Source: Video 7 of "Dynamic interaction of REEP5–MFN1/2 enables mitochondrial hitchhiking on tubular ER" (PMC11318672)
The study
The authors use human cultured cells and mouse fibroblasts to study contacts between the endoplasmic reticulum (ER) and mitochondria, focusing on REEP5, an ER tubule-shaping protein, and the mitochondrial proteins mitofusin 1 and 2 (MFN1/2).

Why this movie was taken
It compares two live U2OS cells side by side, imaged by grazing incidence structured illumination microscopy (GI-SIM). In both, red is HaloTag-MFN2, expressed at a low level and marking mitochondria. Green marks ER: Sec61β in the left panel (control) and mEmerald-REEP5 in the right panel, according to the printed labels; the caption's methods line names only REEP5. Before imaging, cells were kept in low-glucose medium for 3 h to increase mitochondrial dynamics; Trolox was added to reduce phototoxicity. Frames are 10 s apart; the printed clock runs from 0 to 820 s (the caption says 13 min 20 s). Scale bars 5 µm. White arrowheads were added by the authors to point out events of interest.

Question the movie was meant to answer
How do mitochondria and ER tubules move relative to each other over time, and does this differ between the cell expressing Sec61β and the cell expressing REEP5?

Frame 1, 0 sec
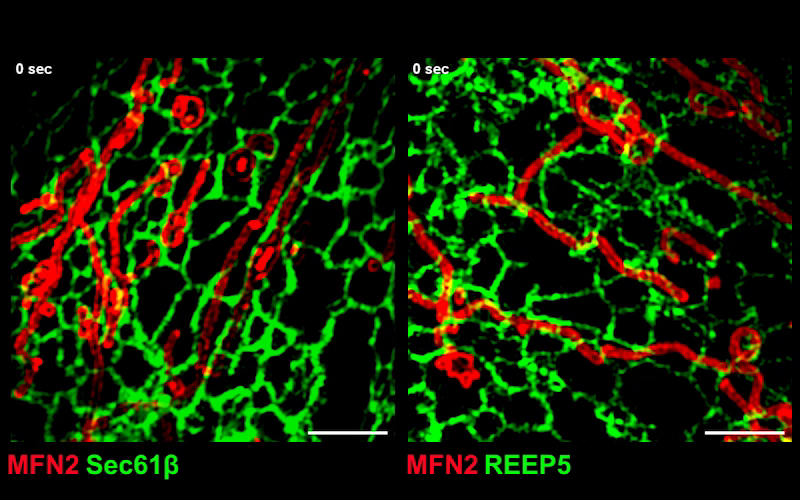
Each U2OS cell displays part of its peripheral ER, a web of thin tubules joined at three-way junctions, with mitochondria threaded through it. In mammalian cells generally, motors carry both organelles along microtubules, and tethers hold their membranes some 10 to 30 nm apart at contacts that support lipid and calcium exchange and mark sites of fission and fusion. Sec61β, a translocon subunit, reports ER membrane broadly, whereas REEP5 inserts hairpins that help curve membrane into tubules. MFN2 drives outer-membrane fusion and, at a low level, outlines the mitochondria here, so many appear as paired edges around a darker interior. The movie will test whether the two organelles move together, and whether that differs between the cells.

At the start, the Sec61β cell has mostly elongated mitochondria lying roughly parallel, probably along microtubules, plus several rings, within a continuous polygonal ER. The REEP5 cell has long, bent or branched mitochondria and some loops; its ER is finer and patchier, with open meshes. REEP5 tubules cross or end on these mitochondria, and the signals overlap at several bends and branch points. Both cells show overlap, which at this resolution means proximity rather than proven tethering; only movement can show whether the organelles are coupled.

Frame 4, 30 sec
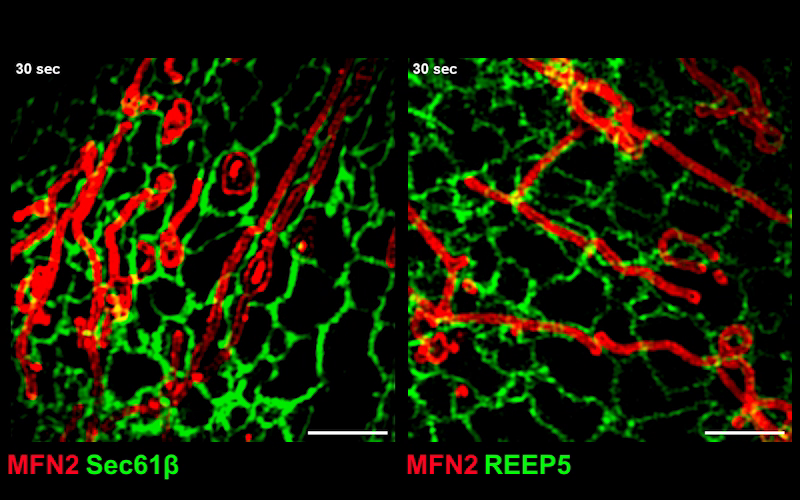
Within 30 s the ER remodels faster than most mitochondria move. In the Sec61β cell, tubules bordering the large open meshes shift, and junctions slide or disappear, so several small polygons merge into larger ones. The long parallel mitochondria beside them largely hold their course, so much of this ER rearranges without carrying mitochondria along. Junction sliding and tubule loss or fusion, known from other cells, probably account for it.

In the REEP5 cell, mitochondria change shape more clearly. The long horizontal one loses some of its kinks and shows a narrow gap at 10 to 20 s, so it is probably two mitochondria abutting end to end. The hooked one bends round into a nearly closed loop, and the crumpled ring moves up toward the branched mitochondrion. A small MFN2-positive body appears below that ring at 20 s and persists; it could have been shed by the ring or have entered the imaged layer. REEP5 overlaps the loop and several bends, but joint movement is not yet established. REEP5 brightness fluctuates by about a quarter between frames, probably from focus or display, so a fainter tubule need not mean ER loss.

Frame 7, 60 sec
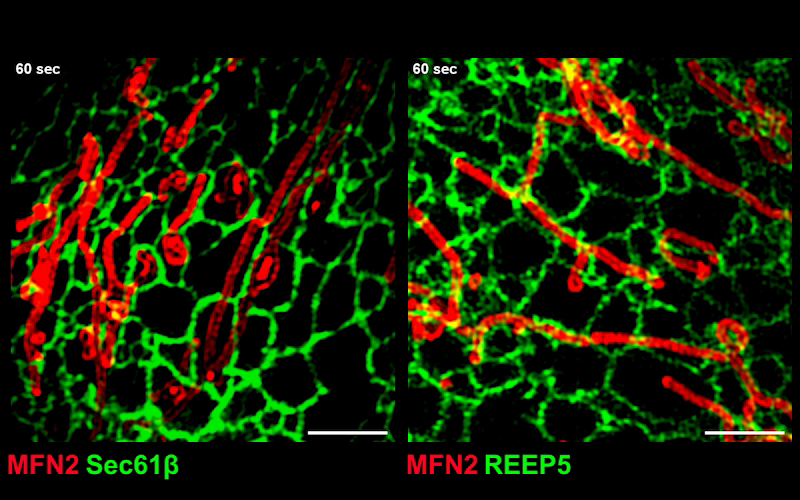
In the REEP5 cell, the branched mitochondrion sends out a new side branch and then draws it back. Between 30 and 40 s the branch grows about 5 µm from the bend where REEP5 overlapped, while the same mitochondrion's free right end shortens by about 2.5 µm, as if part of its length were fed into the branch. The branch then shortens to about half by 60 s, its tip rounding into a bulb. Such fast extension suggests a motor pulling out membrane, as KIF5B does in other cells, mostly at ER contacts [PMC7478960]; the recoil probably reflects lost pull and membrane tension. A REEP5 tubule meets the branch's base, but no tubule clearly extends along with it. Better hints of coupling are the overlap persisting at the Y-shaped branch point and, by 60 s, a sharp corner drawn into the Y's upper arm with REEP5 at its apex.

In the Sec61β cell, the bent mitochondrion's upper end separates by 40 s, possibly by fission, while the ER meshes beside the steadier parallel mitochondria keep rearranging.

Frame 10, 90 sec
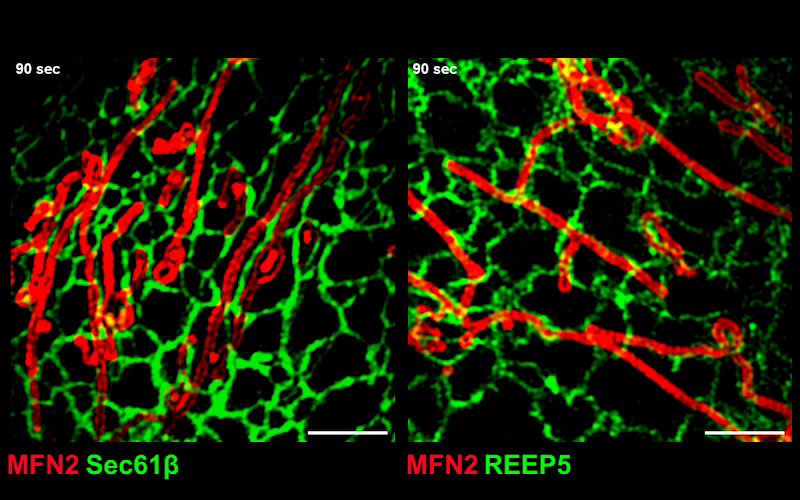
In both cells, mitochondria now send ends toward one another, and some outlines become continuous. In the REEP5 cell the side branch grows out again, reaches the mitochondrion below by 70 s, and is back to roughly half that length by 80 s, so it touched without a lasting join. A separate mitochondrion then advances its free end about 6 µm in 10 s, a speed that fits motor transport, and stays at the gap between the two abutting mitochondria. A small MFN2-positive body also merges with a nearby bend. In the Sec61β cell, a long mitochondrion arriving from above lines up with the bulb-ended one, and by 90 s their outlines are continuous. Without matrix mixing, fusion remains an inference.

REEP5 persists at the Y-shaped branch point and the side branch's base, but no tubule clearly travels with the fast tips. The corner in the Y's upper arm, still sharp and REEP5-overlapped at 70 s, rounds off by 90 s, so that local pull was temporary. Sec61β tubules come to flank a small MFN2-positive body while neighbouring meshes rearrange.

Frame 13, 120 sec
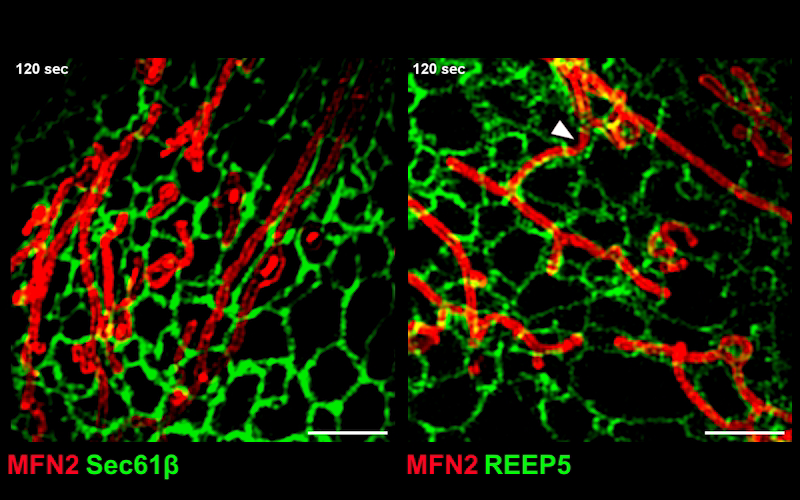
In both cells, contacts between mitochondria come apart about as readily as they form. In the Sec61β cell, the long mitochondrion that had lined up with the bulb-ended one separates from it by 100 s, and the bulb-ended piece bends as the gap widens. That earlier join was therefore a brief fusion followed by fission, or mere overlap.

In the REEP5 cell, the two abutting mitochondria part by about 2 µm. A REEP5 tubule meets their junction at 100 s, and REEP5 still overlaps the retreating end afterward, consistent with contact but not proof of ER-driven separation. The mitochondrion that had reached that gap withdraws some 5 µm over 30 s. The Y-shaped branch now bows and continues into a mitochondrion above (arrowhead), either newly joined or exposed as the cluster untangles. REEP5 stays at its moving base, while another side branch appears at 110 s and is gone by 120 s, leaving a REEP5-overlapped kink.

Sec61β meshes enlarge beside the largely steady parallel mitochondria, again moving independently of them.

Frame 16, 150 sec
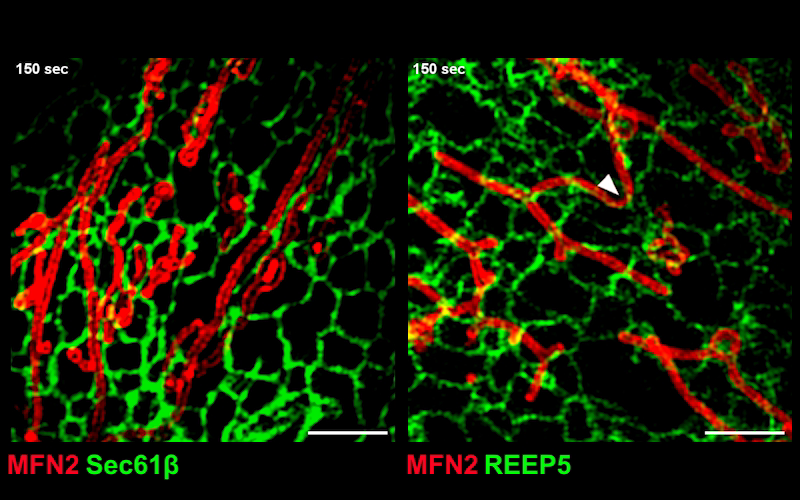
In the REEP5 cell, a pull at one point draws the arrowed mitochondrion into a sharp bend. Its apex travels roughly 4 to 5 µm, fastest between 130 and 140 s, then nearly stops. Both arms follow without parting, so the link to the mitochondrion above now looks like real continuity, though newly formed fusion remains unproven. A motor acting at the apex, or on ER attached there, could produce this shape; REEP5 tubules lie near the apex, but I cannot follow one tubule moving with it throughout. Below, one mitochondrion grows a side branch of about 3 µm that persists through 150 s. The mitochondrion that had withdrawn from the gap shoots its end back out by 5 to 6 µm at 130 s, sliding past its neighbour's end without joining it, and recoils by about 3 µm by 140 s.

In the Sec61β cell, ER polygons again merge and re-divide beside the parallel mitochondria, and a dense, finely perforated ER patch forms at the bottom. These mitochondria are not uniformly steady: a short neighbour advances alongside their lower ends and closes into a loop against one, by fusion or overlap.

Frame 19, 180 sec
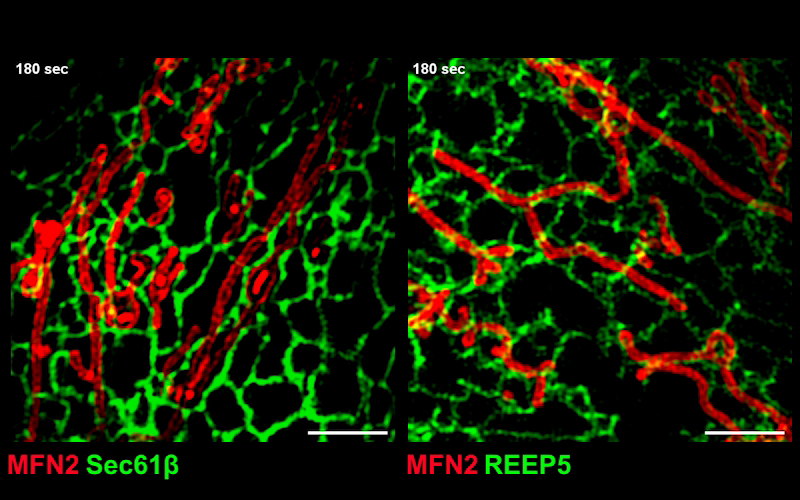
In the REEP5 cell, mitochondria keep extending and recoiling while the pulled bend holds. The bend's apex barely moves after 150 s, so whatever drew it out has probably stalled or anchored there. By 180 s, the side branch beyond the Y-shaped junction shrinks to a kink. Near the looped mitochondrion, a thin branch or free end extends roughly 4 to 5 µm at 170 s and has largely withdrawn by 180 s. The mitochondrion that was hooked at the start, since crumpled into a small ring, uncurls into a short rod and smaller pieces. Farther left, two linked mitochondria separate by 170 s; REEP5 overlaps their connecting segment beforehand, consistent with ER-marked fission, though a lost contact would look similar.

In the Sec61β cell, the dense, perforated ER patch opens into broad polygons within 10 to 20 s, probably by tubule rearrangement, while the parallel mitochondria largely keep their course. Their short neighbour's upper end comes free by 170 s, so its earlier loop was transient contact or fusion, not a lasting join.

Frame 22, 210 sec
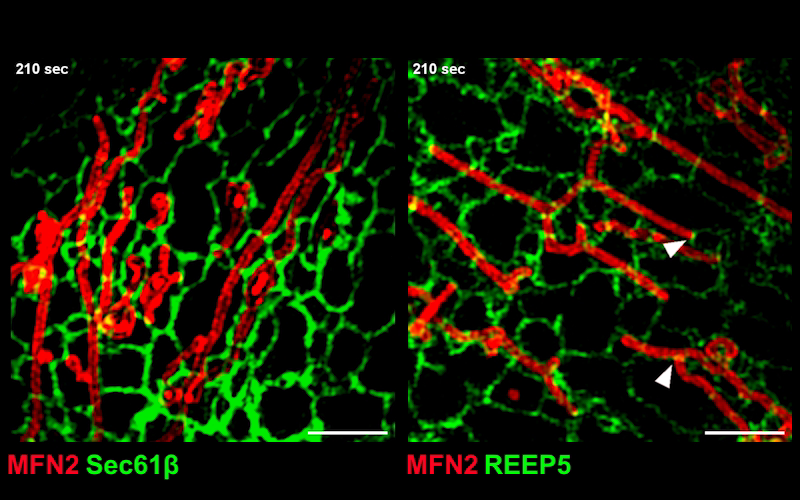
In the REEP5 cell, the pulled bend gives way to a branch point. By 190 s its apex has recoiled about 2 µm, and a new branch of about 5 µm (upper arrowhead) points away from it, then lengthens more slowly to nearly 7 µm. A motor drawing membrane from the apex fits best, so the apex was only temporarily stalled. REEP5 overlaps the branch's tip by 210 s, but I cannot follow one tubule travelling with it. The crumpled pieces beside it become a hook that straightens parallel to the branch by 210 s, suggesting a shared microtubule path. The lower arm's kink also sprouts a side branch of about 2 µm at 200 s, so a second bend becomes a branch point. At the lower arrowhead, a formerly projecting end now meets its neighbour's side, and this junction slides roughly 1 to 1.5 µm toward the loop. That fits end-to-side fusion or a sliding contact.

In the Sec61β cell, broad ER polygons merge or collapse into a dense, perforated patch by 200 s while the parallel mitochondria largely stay put. The short neighbour's upper end touches one again, so that contact is repeatable.

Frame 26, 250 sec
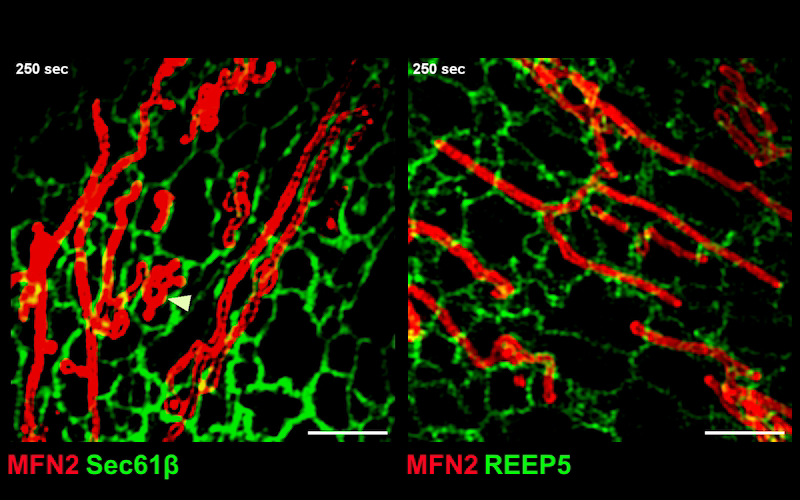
In the REEP5 cell, the new branch extends in bursts, growing from about 7 to 13 µm. Its tip runs about 4 µm by 220 s, pauses, advances about 2 µm by 240 s, then stalls. Stop-and-go motion along one straight line fits intermittent motor pulling on a microtubule. REEP5 tubules touch the branch at several points and its tip, but I cannot follow one advancing with the tip.

Near the branch's base, the lower arm's small side branch meets the stem below the Y at 220 s, short-circuiting the kink, and the arm is a single straighter tube by 230 to 240 s; fusion of that tip with the stem would explain it, but crossing membranes could look similar. By 250 s the link to the mitochondrion above pulls partly away at a REEP5-overlapped junction. The parallel mitochondrion beside the branch parts into two pieces, either by fission or by losing a contact. The junction at the lower arrowhead slides to its partner's end by 230 s as the loop there opens.

In the Sec61β cell, the arrowed cluster becomes more lobed but hardly travels, while nearby ER polygons re-form and the parallel mitochondria largely keep their course.

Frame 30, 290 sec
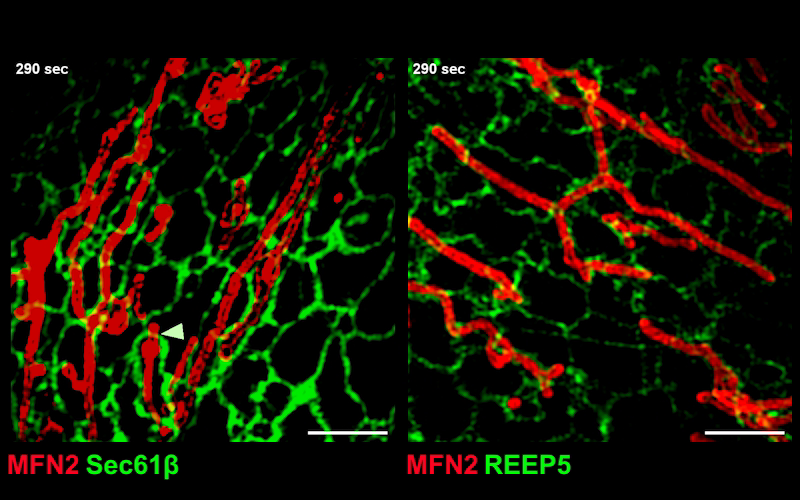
In the Sec61β cell, the arrowed mitochondrial cluster unspools into a straight rod. By 260 s it sends down a thin process about 4 µm long, too fast for passive relaxation alone and probably motor-driven. The process reaches the lower ends of the parallel mitochondria by 270 s, then the body feeds into it and pulls free of its hooked neighbour by 290 s. Sec61β tubules come to flank the rod, although it extends faster than I can follow any single tubule. The parallel mitochondria also lose a side arm, which becomes a separate short rod by 270 s, consistent with fission or a lost contact.

In the REEP5 cell, junctions re-form. By 270 s the link to the mitochondrion above is closed again and holds as a three-way, REEP5-overlapped junction; the two parted pieces also rejoin by 260 s, so both separations were reversible. The 13 µm branch stays stalled, while the lower arm's end beyond its bend shortens from about 7.5 to 4 µm, leaving REEP5 at the sharpened bend.

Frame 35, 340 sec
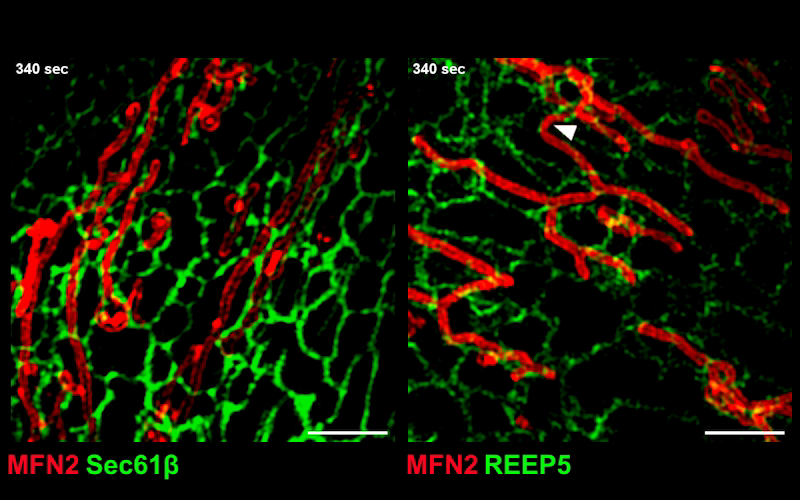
In the REEP5 cell, the 13 µm branch loses its pull and the network behind it goes slack. From 310 to 330 s its tip recoils, leaving about 6 µm; this fits a motor letting go and membrane tension drawing the branch back. The arrowed link to the mitochondrion above kinks as the branch shortens. At 330 s a small gap, where REEP5 lies, seems to open at its upper end, but by 340 s the link has bowed into a hook that reaches the mitochondria above again, so any parting was brief. The three-way junction survives, and the lower arm's REEP5-overlapped bend sprouts a short branch by 310 s, so a bend again becomes a branch point. Farther left, two mitochondria meet end to end by 330 s. I still cannot follow one tubule moving with the recoil.

In the Sec61β cell, the arrowed rod slides down and rounds into a looped body at the lower ends of the parallel mitochondria by 310 s. One of these narrows or parts near there from 320 s, possibly by fission. Neighbouring ER meshes subdivide into narrower polygons by 340 s without a matching mitochondrial movement.

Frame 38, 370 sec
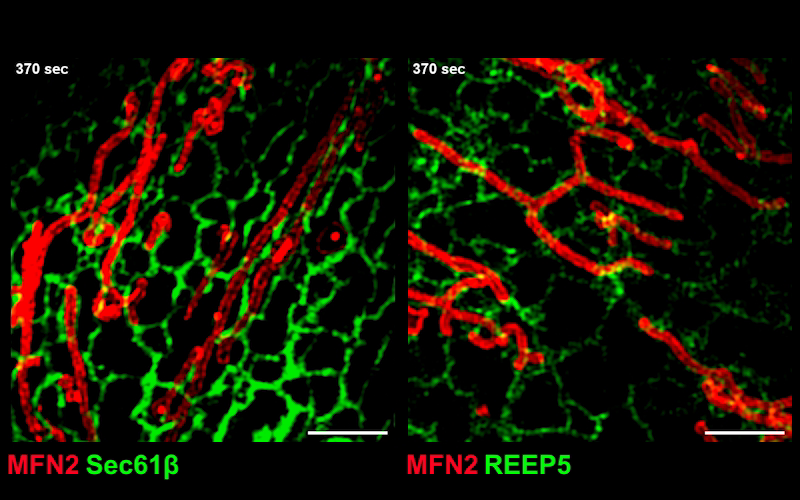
In the REEP5 cell, the slack mitochondrial network pulls taut again. By 350 s the wavy arms straighten and two three-way junctions spread toward 120°, the shape expected when similar tensions balance at each node. The hooked link now runs straight up to the mitochondria above, and by 370 s it bends into a short rod there, so it is still attached. Below, the junction slides about 1.5 µm out along the lower arm's short branch by 350 s, until the branch's tip is all that remains, as a sharp apex. REEP5 stays beside that apex, which fits an ER-linked anchor holding the tip while tension draws the junction to it, and a small neighbour sprouts a branch at a REEP5-rich spot by 370 s. Farther left, crossing mitochondria seem to swap partners between 350 and 370 s; a REEP5 tubule meets one shifting tip at 360 and 370 s, a better hint of coupling.

In the Sec61β cell, a long mitochondrion on the left parts by 350 s, and its lower piece stays separate, favouring fission over brief detachment. Nearby ER polygons keep reshaping around it.

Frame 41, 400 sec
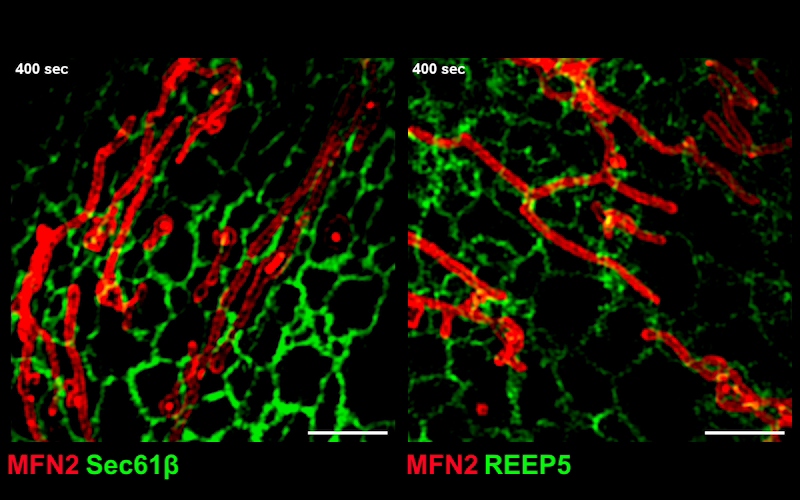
In the REEP5 cell, tension keeps redistributing through the mitochondrial network. The upper three-way junction loosens at 380 s, when the shortened branch's base looks detached, and re-forms by 390 s about 2 µm farther out along that branch; its tip hardly moves, so the branch loses length from its base. The link above runs straight into the mitochondria there, so that connection outlasted the slackening. The left arm kinks from 380 s at a REEP5-overlapped spot, which fits a sideways pull, perhaps through attached ER. The lower arm first curls back at its bend, then straightens and sends its end about 3 µm outward by 400 s. A REEP5-rich patch stays near the former bend, so any anchor there released or slid, which weakens the anchor reading. Farther left, the hooked mitochondria gather into a compact, REEP5-overlapped cluster.

In the Sec61β cell, the end piece of one parallel mitochondrion looks separate by 390 s and still at 400 s. Sec61β tubules lay near the site beforehand, consistent with ER-associated fission. The nearby short rod shortens as its upper end swells into a ring overlapping Sec61β, while surrounding polygons keep rearranging independently.

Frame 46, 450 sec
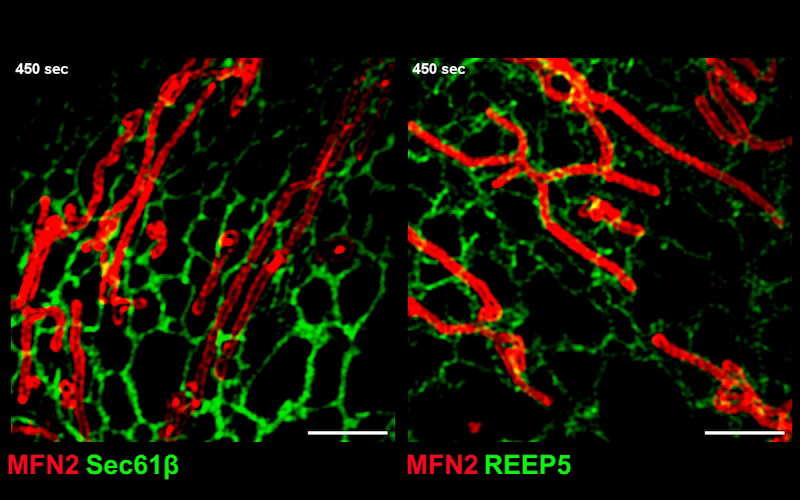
In the REEP5 cell, the kinked, REEP5-overlapped spot on the left arm becomes a branch point. By 410 s a branch of about 3 µm rises from it, probably pulled by a motor. From 410 to 450 s the branch's base slides about 4 µm toward the Y-shaped junction, thinning at a REEP5 spot on the way at 430 s (arrowhead). By 450 s a second process, about 2 µm long, emerges from the opposite side, making a cross. The original branch may have been cut there and slid across, or a new process may have been pulled out; 10 s sampling cannot separate these. The recurring bend, REEP5 overlap, then branch supports an ER-linked pulling site, though I still see no tubule carrying the tip. The lower arm shortens and bends sharply, while the compact cluster farther left uncoils and sends an end outward by 450 s.

In the Sec61β cell, the thick left mitochondrion seems to part by 440 s, with a side arm below it arching into a hook. ER meshes open into larger polygons beside parallel mitochondria that hardly move.

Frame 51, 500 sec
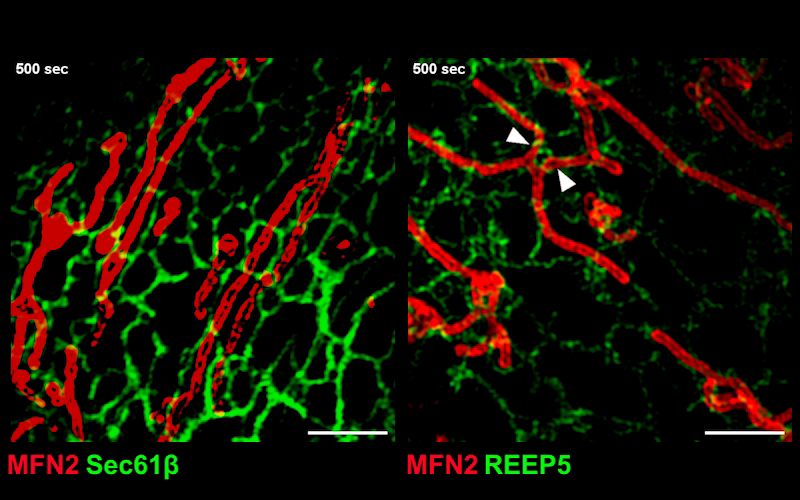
In the REEP5 cell, two REEP5-marked points on the mitochondrial network are drawn together. The marked bend on the left arm's upper branch and the marked spot on the arm right of the Y-shaped junction (arrowheads) first move slightly apart by 470 s, then close to about 2.5 µm by 500 s, mostly after 490 s. REEP5 remains at both as the arms kink and the left branch's base slides almost onto the Y. This is better evidence of joint movement than before, although ER could be pulling or simply riding along. Meanwhile the cross loses its short lower process by 480 s, and its upper branch grows from roughly 3 to 6 µm, probably under motor pull.

In the Sec61β cell, the parallel mitochondria keep their course, but one sends its lower end down about 2 µm by 470 s, where it meets Sec61β tubules. Neighbouring polygons merge and re-divide independently. The new beaded mitochondrial outlines are probably weak-signal reconstruction, not fragmentation.

